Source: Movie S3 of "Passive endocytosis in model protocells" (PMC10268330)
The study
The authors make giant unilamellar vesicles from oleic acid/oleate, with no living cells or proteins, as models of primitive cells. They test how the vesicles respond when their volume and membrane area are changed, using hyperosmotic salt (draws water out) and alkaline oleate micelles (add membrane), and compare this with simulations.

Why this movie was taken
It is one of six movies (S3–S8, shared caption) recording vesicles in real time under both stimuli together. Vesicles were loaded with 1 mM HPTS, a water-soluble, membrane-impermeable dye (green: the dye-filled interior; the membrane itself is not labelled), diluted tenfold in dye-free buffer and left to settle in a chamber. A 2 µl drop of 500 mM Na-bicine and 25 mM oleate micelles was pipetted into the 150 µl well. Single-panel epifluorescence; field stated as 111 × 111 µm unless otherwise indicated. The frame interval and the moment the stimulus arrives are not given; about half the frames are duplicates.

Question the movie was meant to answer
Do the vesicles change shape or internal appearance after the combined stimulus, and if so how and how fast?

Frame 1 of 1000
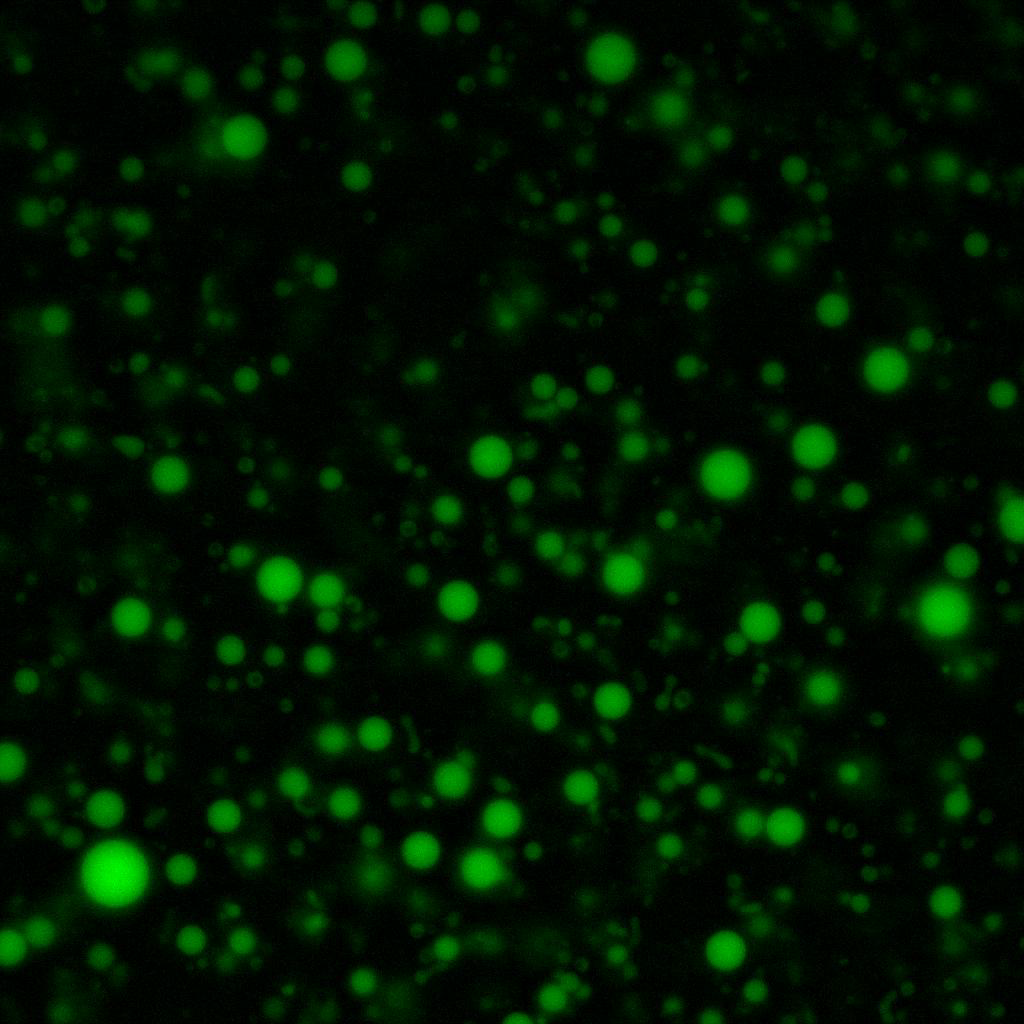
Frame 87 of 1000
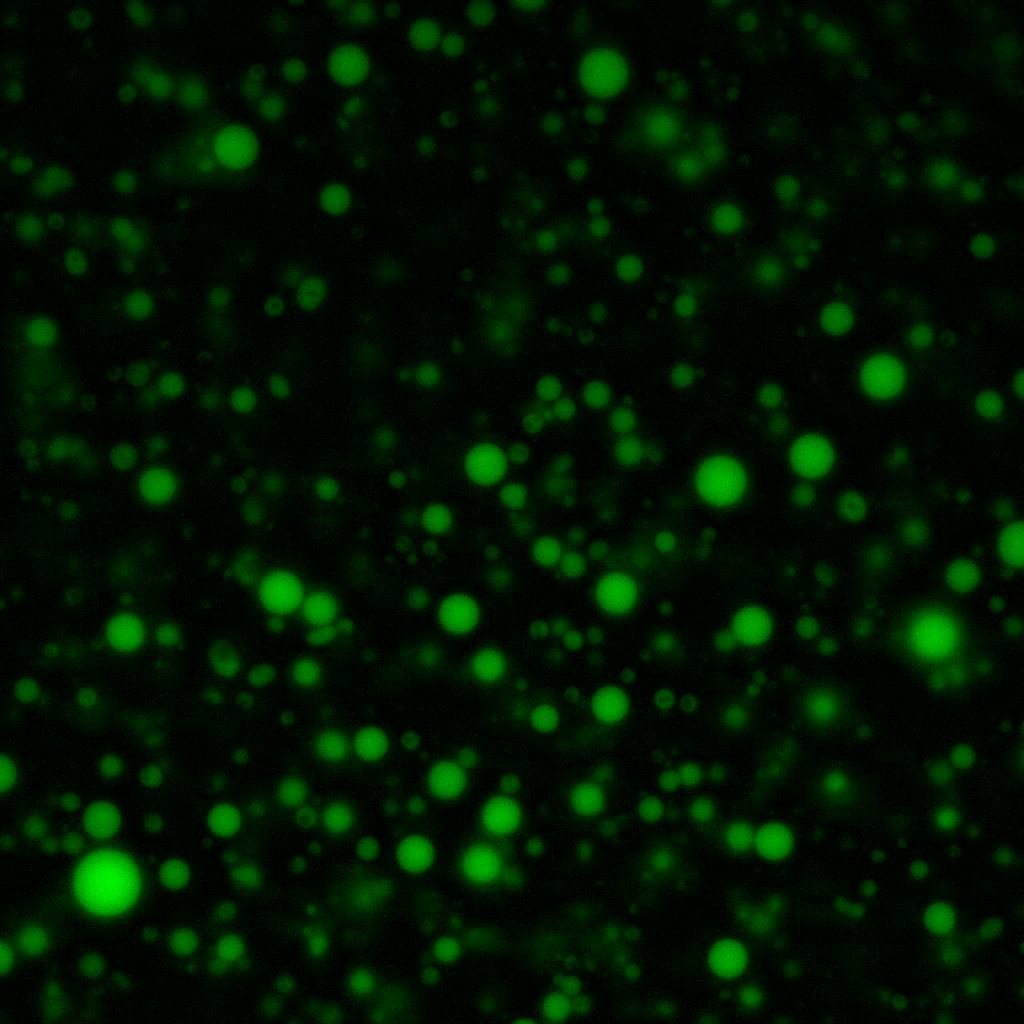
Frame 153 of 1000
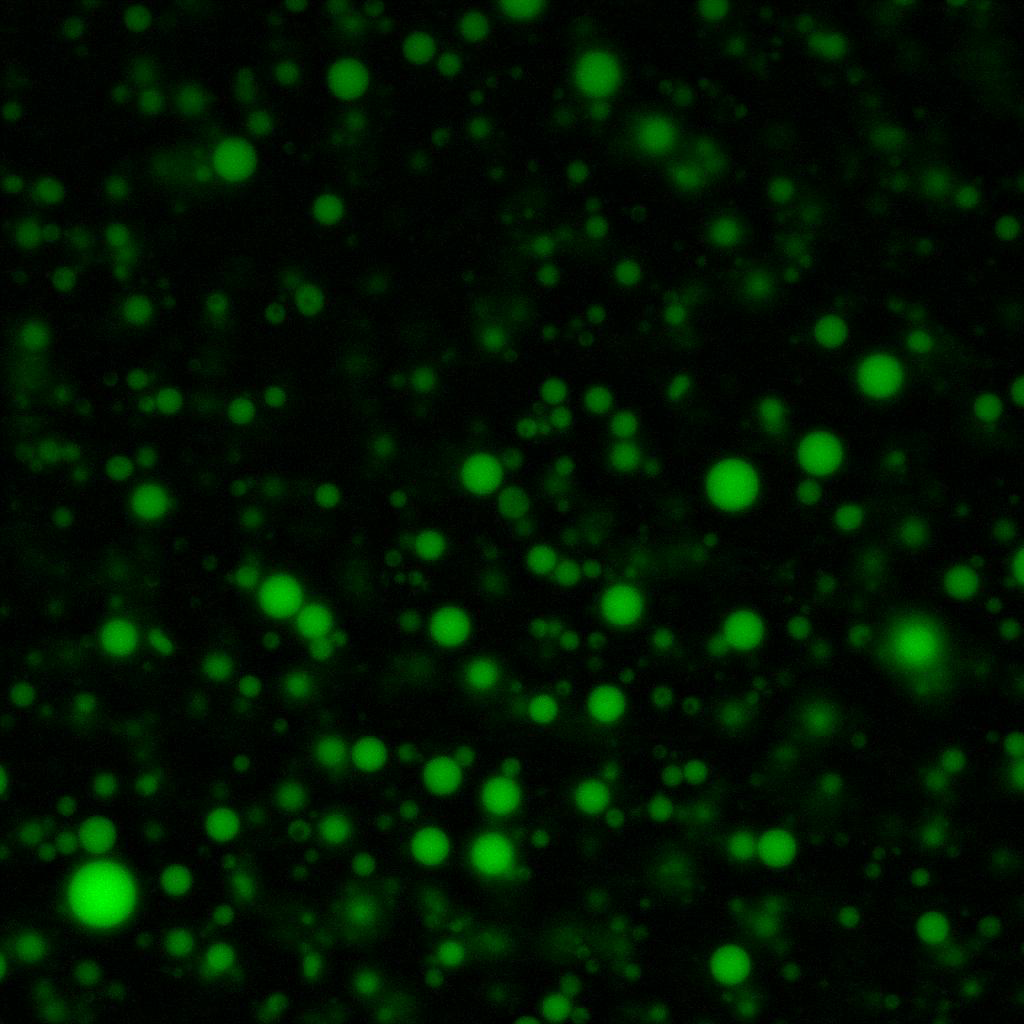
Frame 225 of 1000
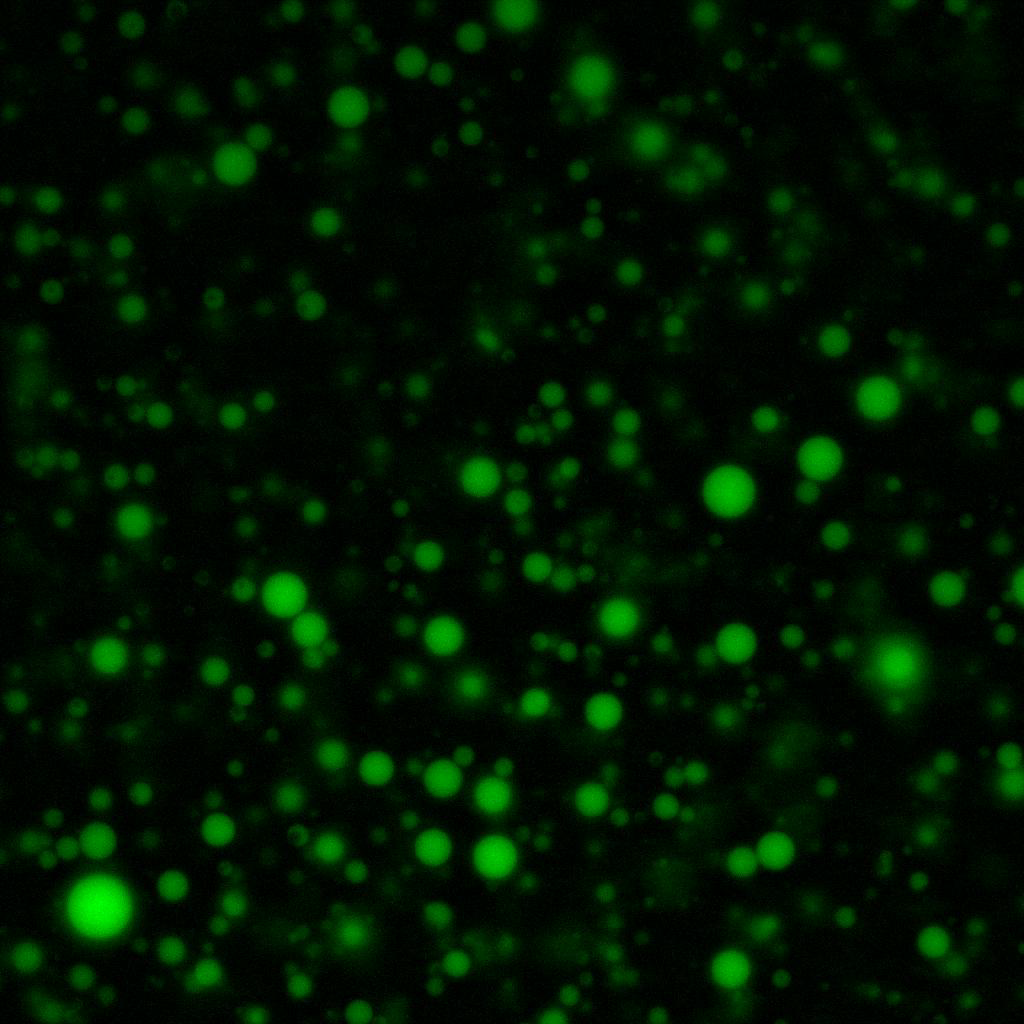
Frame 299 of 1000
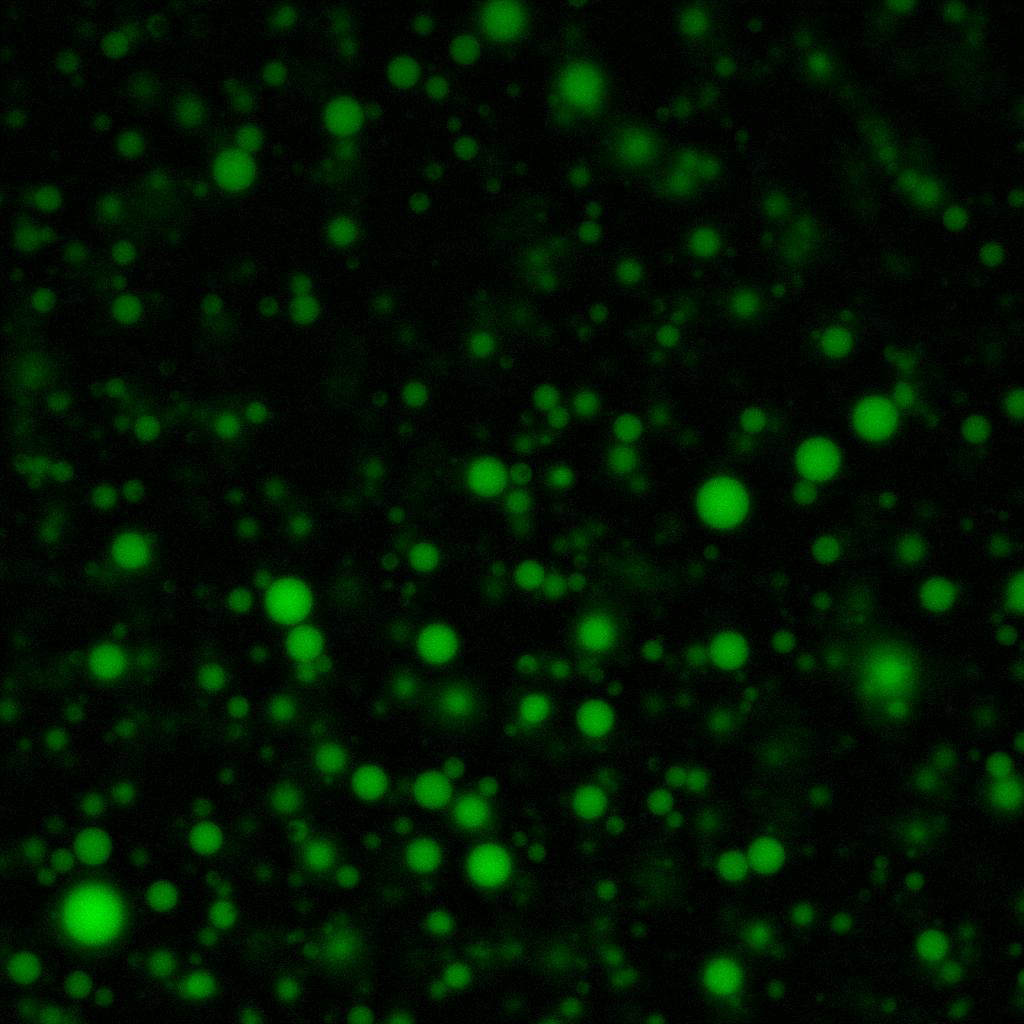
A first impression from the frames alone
Tubules round up while nearby spheres elongate, in overlapping time windows. Seen: three followed tubules shorten into dark-centred round bodies (about frames 17–49). Nearby, two adjacent small vesicles are bean- or rod-shaped at frames 58–87 and round again by about frame 115. Tubules never become common again. Established: vesicle shape depends on reduced volume and on the area difference between leaflets, and prolate and stomatocyte branches can coexist. Inference: if water loss alone acted, a tubule should only become more deflated, not switch branch. The switch suggests changing leaflet asymmetry (first outward, then inward), with the starting reduced volume setting where each vesicle enters the sequence. The lack of return suggests hysteresis. Idealised geometry: a capsule of 4.5 × 1.3 µm can become a cup about 2.2 µm wide with a pocket of about 0.9 µm at unchanged area and volume. The conversion may therefore need no net water loss or membrane gain, although optical blur makes the tubule width uncertain.

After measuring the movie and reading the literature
Tubes round up while neighbouring spheres start elongating
After a drop of salt and fatty-acid micelles, three rod-shaped fatty-acid bubbles rounded up while a few nearby round ones were only starting to stretch, as if some bubbles follow one course of shape changes out of step.

What could not be tested comes first. There is no control movie with salt alone, micelles alone or a mock drop, only the interior is labelled, and none of the three tubules followed in Movie S3 was seen to start as a sphere. Cause is therefore inference throughout.

The event itself is seen. Three of three followed tubules, about 4.7 µm long and 1.3 µm wide, became round bodies about 2 µm across, mostly between frames 21 and 41. They widened as they shortened, and in two of the three the dye total barely changed, so they did not tip on end or fade from focus. Meanwhile a 2.3 µm sphere nearby grew a side cone, stretched to 3.3 x 1.8 µm by frame 41, became wide and dim, and was round by frame 153; a second was measured doing much the same and a third was followed by eye. Elongation began by about frame 13-19, earlier than the first reader stated.

The simplest reading is one sequence run out of step, not two opposite responses. In one crop of S4, about eight spheres grew tails or elongated and then rounded, a few with clear dark pockets, after small tubules there had become rings (by eye). One S6 vesicle went from sphere to rod to round. The claim is limited to vesicles that change: 12 of 25 initially round vesicles in S3 and 6 of 15 in S4 did not elongate in the window tracked. What sets the delay is unknown. Small-before-large is suggested by eye in S4, but no test supported it and several weak correlations ran the other way. No sweep across the field was found.

Dye totals were not steady for the spheres, and one neighbour that stayed round dimmed strongly, so local focus change may affect their late frames.

The paper already reports the sequence in text, captions and Fig. 5, and proposes leaflet asymmetry with the mechanism left open. What is left is the out-of-step timing between neighbours, which I did not find discussed and which a shared sequence with variable delay would give.

The first reader's further steps are weaker. Leaflet reversal fits but is unmeasured. Water loss alone is not excluded, since deflating polymersomes are reported to cross rod, disc and cup transitions with hysteresis. Hysteresis and conversion at constant volume were not tested: the stimulus is never reversed, and retained dye does not show retained water. The result is a sound but ordinary view of a published process.

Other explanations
(1) Tumbling or leaving focus: about 3% for the tubules, since width rises from 1.3 to about 2 µm in 3 of 3 and dye total is nearly constant in T2 and T3. For A's and B's late changes, tilt and focus may contribute: a round neighbour dimmed there too.
(2) Water loss alone, with an unchanged preferred curvature: not excluded, about 35%. The premise that a more deflated tubule must stay a tubule is too strong: lower reduced volume can itself favour disc and cup shapes (established theory), and PMC5007325 reports discontinuous rod/disc/cup transitions with hysteresis during osmotic deflation.
(3) Tubules that existed before the stimulus and take a separate route from the spheres: about 15%; cannot be tested because the recording shows no time before the stimulus. S4, where spheres form tails and then pockets, argues against it.
(4) Unequal arrival of the drop: event end time did not correlate with x or y in S3 (rho -0.05, -0.13; 138 events) or S4 (-0.06, -0.09; 103 events). The lists contain noise and touching pairs, so a weak gradient is not excluded.
(5) Size sets the delay: by eye in S4 small precede large. Every test failed to support it: onset against diameter rho 0.36, p 0.35, n=9 (S4) and -0.32, p 0.29, n=13 (S3); event end time against diameter went the other way, rho -0.20, p 0.04 (S4), -0.12, p 0.17 (S3), and -0.26, p 0.02 in a check. Not claimed.
(6) Hysteresis: not tested, because the stimulus is never reversed.
(7) Conversion at unchanged area and volume: not tested; a constant dye total shows retained dye, not constant water volume.

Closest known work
Nearest: PMC10268330, the source paper (opened in parts). Same movies and same shape sequence. Left as new: only that neighbours are out of step, shown for 3 tubules and 2-3 spheres in S3 and by eye in one S4 crop.
PMC5007325 (opened at passages): osmotically driven polymersomes form rods, discs and stomatocytes with discontinuous, hysteretic transitions. Differs in material, size, absence of membrane addition, and in not following individual neighbours.
PMC8785185 (opened at passages): DOPC vesicles turn from sphere to prolate under osmotic stress and form inner daughters when the stress is reversed; larger ones deform more. Differs in needing two steps and no micelles.
PMC9224789, PMC10859933, PMC12550850: abstracts only; related osmotic shape change in lipid vesicles.

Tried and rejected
Population counts of elongated objects: contaminated by touching pairs and noise. First linking: only S3 finished; rho -0.26 between rounding time and diameter, n=75, with late small noisy objects. Second run returned nothing. Isolated-event tracking: 103 events in S4, 138 in S3, spread through the whole window, many probably noise; correlation with size weakly negative, against small-first. Onset test on vesicles round at frame 1: 9 of 15 (S4) and 13 of 25 (S3) called as elongating, too few and almost none above 2.6 µm. Track C was a merged pair and discarded; a check failed. Blur-model area and volume fits, and vesicle-by-vesicle tracking in S1, S6 and S8, were not done.

